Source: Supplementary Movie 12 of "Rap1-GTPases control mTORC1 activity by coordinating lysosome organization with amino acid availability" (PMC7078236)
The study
The authors change the amount or activity of the small GTPases Rap1A and Rap1B in cultured human cells and examine lysosomes, the actin cytoskeleton and mTORC1, a kinase complex that responds to nutrients.

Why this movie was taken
It belongs to a pair (Movies 11 and 12) comparing actin in live HEK293A cells with and without Rap1. This one is taken to be the cell treated with siRNA against both Rap1A and Rap1B, with Movie 11 as the control; this is inferred from the file order, because the movie's own description was not available. Cells were transfected with siRNA, then with LifeAct-EGFP, and assessed 24–30 h later. Green is LifeAct-EGFP, which labels F-actin; the paper calls the small labelled structures it measured actin patches. Lysosomes and nuclei are not labelled in this movie. There is one panel, a live confocal recording of a single plane. The printed clock runs from 0 to 59 s over 60 frames, about 1 s apart. Scale bar 1 µm.

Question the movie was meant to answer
How do the actin patches behave over one minute in a cell lacking Rap1A and Rap1B?

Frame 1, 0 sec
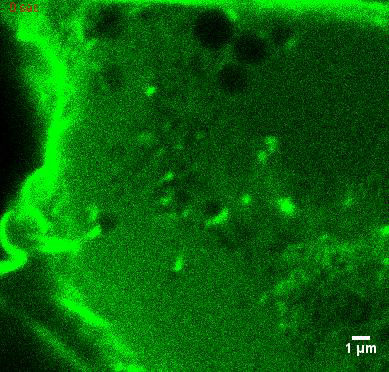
An HEK293A cell, presumed to be depleted of Rap1A and Rap1B, keeps its F-actin in two main pools, and LifeAct-EGFP reports both. The first is the cortex, a contractile meshwork under the plasma membrane that sets cell shape. It is intense along the cell margins and curls into a loop about 2–3 µm across at one edge, probably a ruffle or protrusion cut in cross-section. The second is the set of discrete patches inside the cytoplasm, mostly 0.5–1 µm long, scattered singly or in pairs. The diffuse haze between them is probably unbound reporter plus reporter on actin monomers.

In other cells, such internal patches are often branched networks nucleated by Arp2/3 on endosomes or lysosomes, where continual assembly and disassembly helps shape, move or divide the membrane. Two patches here lie against small dark, reporter-excluding bodies, one deep in the cytoplasm and one near the cortical loop, which fits actin on vesicles. Without a lysosome marker, their identity is a guess, as is that of the larger dark vacuole-like spheres near the upper margin.

Rap1 normally regulates adhesion and actin; here the question is whether patches persist, move or turn over without it. One frame gives only their starting distribution, not their dynamics.

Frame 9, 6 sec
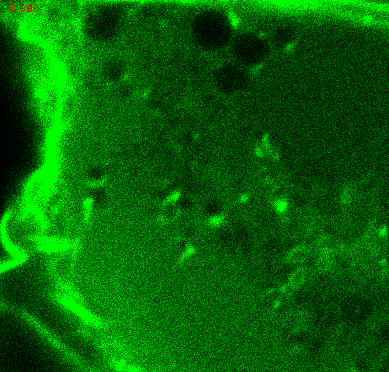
The actin patches are mobile and behave like structures attached to vesicles, while the cortex barely changes. Near the cortical loop, one dark body and the patch against it travel together along the cell margin, covering roughly 1.6 µm by 8 s on the printed clock, most of it in the first 5 s (about 0.2 µm/s overall). The patch stays on the trailing side and draws out into a short tail, as expected if branched actin growing at the membrane pushes the vesicle. Motor transport carrying the actin along is equally possible. A second dark body appears just ahead at 3 s, and two small patches between the pair later give way to a thin band, perhaps actin at a contact or a division site. The whole optical section shifts slightly at 3 s, so this body may simply have entered the plane.

Patches differ in fate. The brightest deep patch and the one under its dark body persist, the nearby pair rearranges into an open cluster, and a lone upper patch elongates and fades, through disassembly or by leaving focus. An isolated patch in the peripheral cytoplasm shifts about 1 µm in 2 s and carries a short tail by 8 s. With Rap1 presumed depleted, then, patches are apparently still dynamic; any difference from normal needs the control.

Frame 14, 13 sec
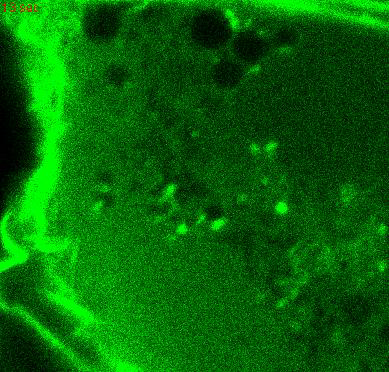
The cell now shows the disassembly side of patch turnover: actin leaves some vesicle-like bodies while the bodies stay nearby. Near the cortical loop, the two reporter-excluding bodies drift about half a micron inward. The thin band between them and the trailing patch stay bright until about 11 s, then shrink and dim together by 13 s. The optical section shifts slightly at 11 s, but the actin is still bright after that shift and fades once the section is steady, with both bodies still visible, so real loss of F-actin is likelier. No split is seen, so the band need not mark division.

Deeper in, the lone tailed patch travels roughly 1 µm toward the central group in about 3 s, becoming compact and slowing on arrival. Its tail points backward, consistent with actin-driven propulsion, though motor transport still fits. A small new patch appears between it and the patch under the dark body. The open cluster condenses into two spots at 12 s, just after the section shift, which may contribute. The brightest patch persists almost in place, so lifetimes differ even between neighbours. The cortex keeps its form, although the actin bar at the base of the loop begins to weaken.

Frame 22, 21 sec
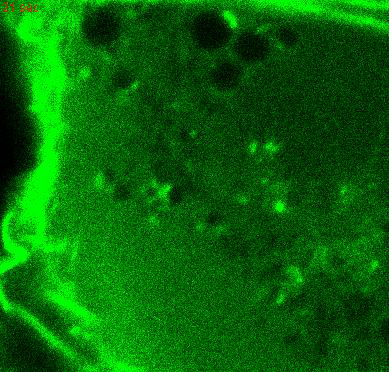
Vesicle-associated actin is now seen both disassembling and reassembling. The patch under the deep dark body stays bright until 19 s, loses close to half its signal by 20 s and is nearly gone at 21 s, while its body remains in the plane, which again favours filament loss over a focus shift. The formerly travelling patch, about 3 µm away, stretches into a short bar from about 16 s and mostly disappears between 19 and 20 s. These two losses fall within about a second of each other, so neighbouring patches may share a trigger, although a slight tilt of this part of the cytoplasm could also link them.

Near the cortical loop, actin brightens again on the cortex-facing side of the two bodies from about 15 s, so the earlier loss was not final. By 21 s the lower body has moved inward and carries little actin, while the upper keeps its patch. In the central cluster, filaments form a nearly complete ring around a small dark core from 18 to 20 s, then draw together beside a larger body. The ring may be a coat on a small vesicle or several adjoining patches.

Repeated nucleation and severing, perhaps by Arp2/3 and cofilin, could explain these cycles. The brightest patch and the nearby pair persist, so turnover is not cell-wide. The cortex changes only slowly.

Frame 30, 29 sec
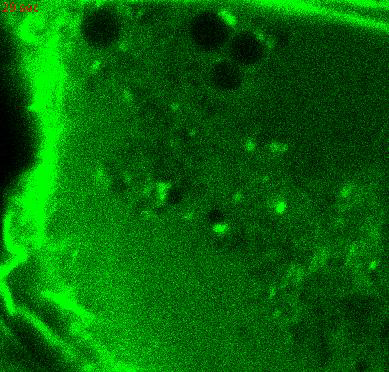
The same vesicle-like body loses its actin and then regains it, so assembly can restart at one site. The deep body, almost bare at 21 s, gains weak patches at its edge by 22 s. The one beneath it is already clear at 23 s, holds steady, then becomes compact and bright by 29 s, with the body in the plane throughout. The gap therefore lasts only about 2 s. Local renucleation, probably by Arp2/3, explains this better than a focus shift, though a neighbouring patch could also have docked.

In the central cluster, actin surrounds a small dark core until about 26 s, then gathers into a short bar against the larger body, suggesting remodelling more than loss. The right member of the nearby pair lengthens and starts to look double, while the brightest patch persists almost in place.

Another body, between the lateral cortex and the vacuole-like spheres, carries actin that shifts along its rim. The body fades at 26–27 s, yet a streak and a spot of actin beside it are still bright at 28 s, so the body probably left the plane or moved off while its actin remained. The streak is gone by 29 s.

At the cell edge, a thin actin-lined margin outside the cortical loop meets the loop's outer arm by about 24 s and closes off a dark wedge, probably a fold of this edge or a neighbouring cell's border. The rest of the cortex is steady.

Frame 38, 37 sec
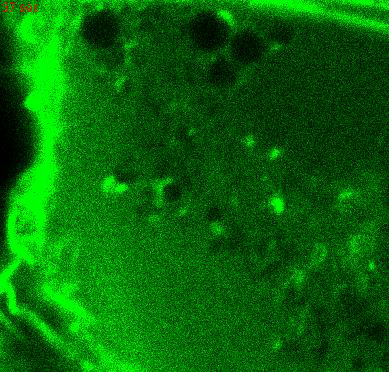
Actin builds up sharply on one pair of vesicle-like bodies while the deep body's patch weakens, so patch turnover appears to be set locally rather than cell-wide. The pair is the one that earlier travelled beside the cortical loop and now lies between the lateral cortex and the central cluster. Weak actin on its upper body brightens sharply at 33–34 s, as a second patch grows against the lower body. The two patches stand apart at 36 s and draw together by 37 s under the one body still clearly seen; the other may have left the plane or merged with it. A burst of branched nucleation, probably by Arp2/3, fits this, although the strengthening could partly reflect actin moving into the plane.

The deep body's rebuilt patch fluctuates, is bright at 32–33 s and falls to about two-thirds of that by 37 s without disappearing. The body also becomes fainter, so this dip is weaker evidence for disassembly than the near-complete loss at 21 s.

The central actin keeps its contact with the larger body. The right member of the nearby pair, double-looking at 29 s, becomes compact, and the brightest patch persists and enlarges. Beside the lateral vacuole-like sphere, a spot and a short streak of actin are bright from 31 s and weaken by 36–37 s.

The cortex stays broadly stable, apart from a small outward bulge on the lateral margin that becomes more prominent, probably local protrusion.

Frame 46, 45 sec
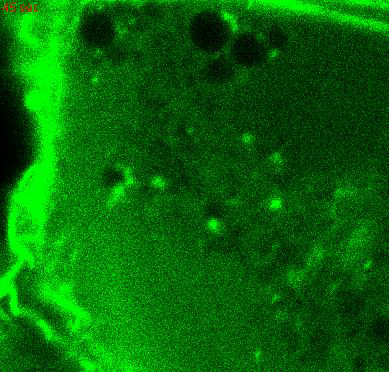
Actin on the vesicle-like bodies keeps remodelling, and on one body it also redistributes around the surface. On the body nearest the lateral cortex, the two spots fuse by 38 s and stretch into a tapered bar by 40–42 s. Meanwhile a second patch appears on the inward side at 40 s and extends along the rim by 44 s, as the first thins and dims. Fresh nucleation, probably by Arp2/3, alongside severing of the older network would explain this, though the body rotating or an outside patch docking could look similar.

The deep body's patch rises again at 38 s, wavers, and is compact and bright by 45 s. It never comes close to vanishing, so these swings look like an established network gaining and losing filaments, with some vertical movement possible because the body's visibility also varies.

The central actin becomes compact between 42 and 44 s as its larger body disappears, either leaving the plane or separating from it. The right member of the nearby pair becomes diffuse, while the brightest patch shrinks but persists.

The cortex is slowly reshaping: the loop's outer wall has drawn inward, narrowing the loop from about 2 µm at the start to about 1.5 µm.

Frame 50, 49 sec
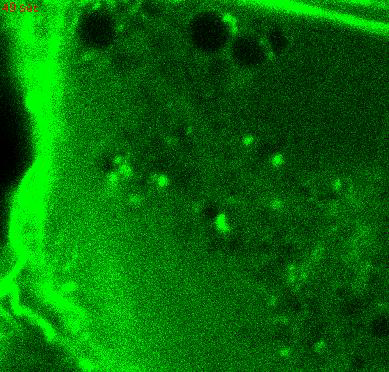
Patch turnover continues, but the optical section itself shifts at 48 s, so several sudden changes here cannot be read as actin dynamics. The cortex broadens and the cytoplasmic haze brightens together at 48–49 s, without any sideways movement of the cell.

The brightest patch, nearly stationary since the start, had already weakened by about a quarter between 38 and 47 s, through slow filament loss or vertical drift. Its further drop to nearly half by 49 s coincides with the shift. The nearby pair's right member does the opposite, becoming compact and bright by 48 s beside a faint dark body. Neighbours lying at different heights would change in opposite directions in this way, so the contrast is not evidence of local control. The pair's other member stays steady, as it has since the start, so some patches are stable over many seconds.

The deep body's actin was already growing before the shift, up to 47 s, which favours new branched actin, probably from Arp2/3. Its broader crescent at 48–49 s may be partly a different slice through the same network, and the slight separation of body and patch is too small to establish propulsion.

On the body nearest the lateral cortex, the continuous strip thins at 47 s and looks broken into spots at 48 s. Severing, perhaps by cofilin, is possible, but the section shift and the fading body could produce the same picture. The cortex keeps its overall form.

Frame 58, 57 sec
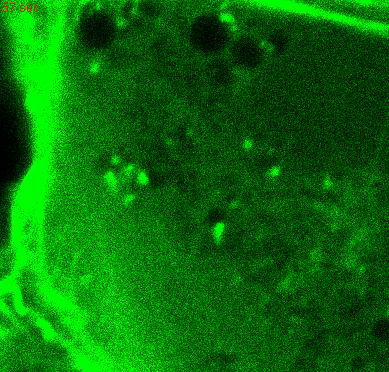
Actin patches keep turning over, and one moves in a way that argues against simple pushing from behind. The optical section returns briefly at 50 s to its earlier level and shifts again by 52 s, after which it is steady, so changes from 52 s are the more trustworthy. The central patch moves about 1 µm toward the lateral cluster between 50 and 57 s, with a dark body clearly visible behind it from 52 s. Because the actin leads, a classic trailing actin tail fits poorly; motor transport or drift is likelier for this pair.

The deep body keeps its actin, which narrows from a crescent into a bar lying alongside the body by 52 s and swings to point away from it by 57 s.

The formerly brightest patch looks stronger at 50 s only as the section returns. It then fades steadily within the stable section and is lost by 57 s, so real disassembly is likely, although slow sinking is not excluded. A patch below the lateral vacuole-like sphere dims and returns with the section, becomes compact against the sphere by 52 s and moves off at 56–57 s; its return need not mean fresh nucleation.

The lateral body's actin dims at 53–54 s and partly recovers, leaving a loose ring of spots with the arriving patch. Near the cortical loop, a spot dims as it shifts inward from the cortex by about 1 µm at 56–57 s, while the cortex persists.

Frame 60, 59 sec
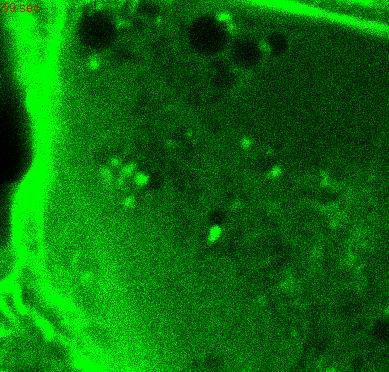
Actin turnover continues to the end of the minute, again patch by patch. In the lateral cluster, the patch facing the cortex thins at 58 s and is weak by 59 s, while a neighbour less than a micron away broadens and the patch that arrived earlier stays bright beside its dark body. Local filament disassembly on one side and assembly on the other would explain this, although the cluster tilting through the plane could contribute.

The deep body keeps a strong patch, which swings further and becomes more compact without pushing the body noticeably. Attachment at one point, with the network reshaping around it, seems likely. The cortex is steady over these last seconds.

Over the minute, then, this presumed Rap1-depleted cell still assembles, moves and dismantles actin patches. Some last seconds, the brightest lasted about 50 s, and one member of the nearby pair lasts the whole minute at nearly constant strength. The bodies first seen beside the cortical loop and the deep body both lose and regain actin. Rap1 is therefore apparently not essential for patch turnover, if knockdown worked, but one cell cannot show whether its loss changes patch number, size or lifetime, and the bodies' identity needs a lysosome marker.

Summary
This HEK293A cell, presumed to lack Rap1A and Rap1B, keeps F-actin in a dense cortex and in small cytoplasmic patches, several lying against dark, reporter-excluding bodies that are probably vesicles. Patches assemble, move, reshape and disappear mostly one by one. Near the cortical loop, actin travels about 1.6 µm with a body by 8 s, fades by 13 s and returns from 15 s. The same bodies then move inward, and their actin brightens sharply at 33–34 s before spreading. The deep body's patch is bright until 19 s, nearly lost at 21 s, clear again by 23 s and strong by 29 s; later it fluctuates but never vanishes. The brightest patch weakens from about 38 s and is lost by 57 s, whereas one member of the nearby pair lasts the whole minute. Arp2/3 nucleation and cofilin severing could drive this turnover, but neither is labelled. The cortex changes more slowly: its loop narrows from about 2 to 1.3 µm, and a thin outer margin meets its arm by about 24 s.

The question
Partly answered. In this presumed Rap1-depleted cell, actin patches remain dynamic, with short directed movements, lifetimes from seconds to at least a minute, and renewed assembly beside the same body. The 19–29 s frames show the deep body's loss and regain best; 33–34 s shows rapid brightening on the lateral bodies, and 52–57 s the loss of the brightest patch in a steady section. The optical section jumps at 3, 11 and 48–52 s, so sudden changes then, especially at 48–50 s, are not safe evidence of turnover. In Movie 11, taken as the control, patches also come and go, and those tracked for at least 8 s move a similar distance over 5 s (roughly 0.2–0.3 µm in both). That comparison is one cell each, in different cell regions, with a brighter reporter in the control, so it can neither show nor exclude an effect of Rap1 on displacement, number, size or lifetime. Rap1 seems dispensable for patch turnover itself, if knockdown worked.

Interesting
First, the deep body loses and regains actin at roughly one site within about 2 s, and a neighbouring patch 3 µm away is lost at nearly the same moment. A stable nucleation domain could recruit Arp2/3 repeatedly, and a shared local signal could clear neighbours together. Confidence is moderate for the loss and regain, low for the shared signal, because a slight tilt could link them. Volumetric imaging with LAMP1, WASH and Arp2/3 markers would test it, followed by acute Arp2/3 inhibition.

Second, actin leads a dark body toward the lateral cluster between 50 and 57 s, arguing against simple pushing from behind. Motor transport or drift may carry both; on endosomes, dynein pulling and branched-actin pushing are thought to act together (PMC8047104). Confidence is moderate for the order and low for the mechanism. Tracking with a microtubule label, then applying nocodazole or CK-666, would help.

Third, actin sits beside the largest vacuole-like sphere throughout the minute, and small spots recur between two neighbouring spheres. It could stabilise, tether or help remodel these membranes, or belong to the adjacent cortex. Confidence in the location is fairly high, in function low. Macropinosome and endolysosome markers, with fusion scored after actin disruption, would test this.

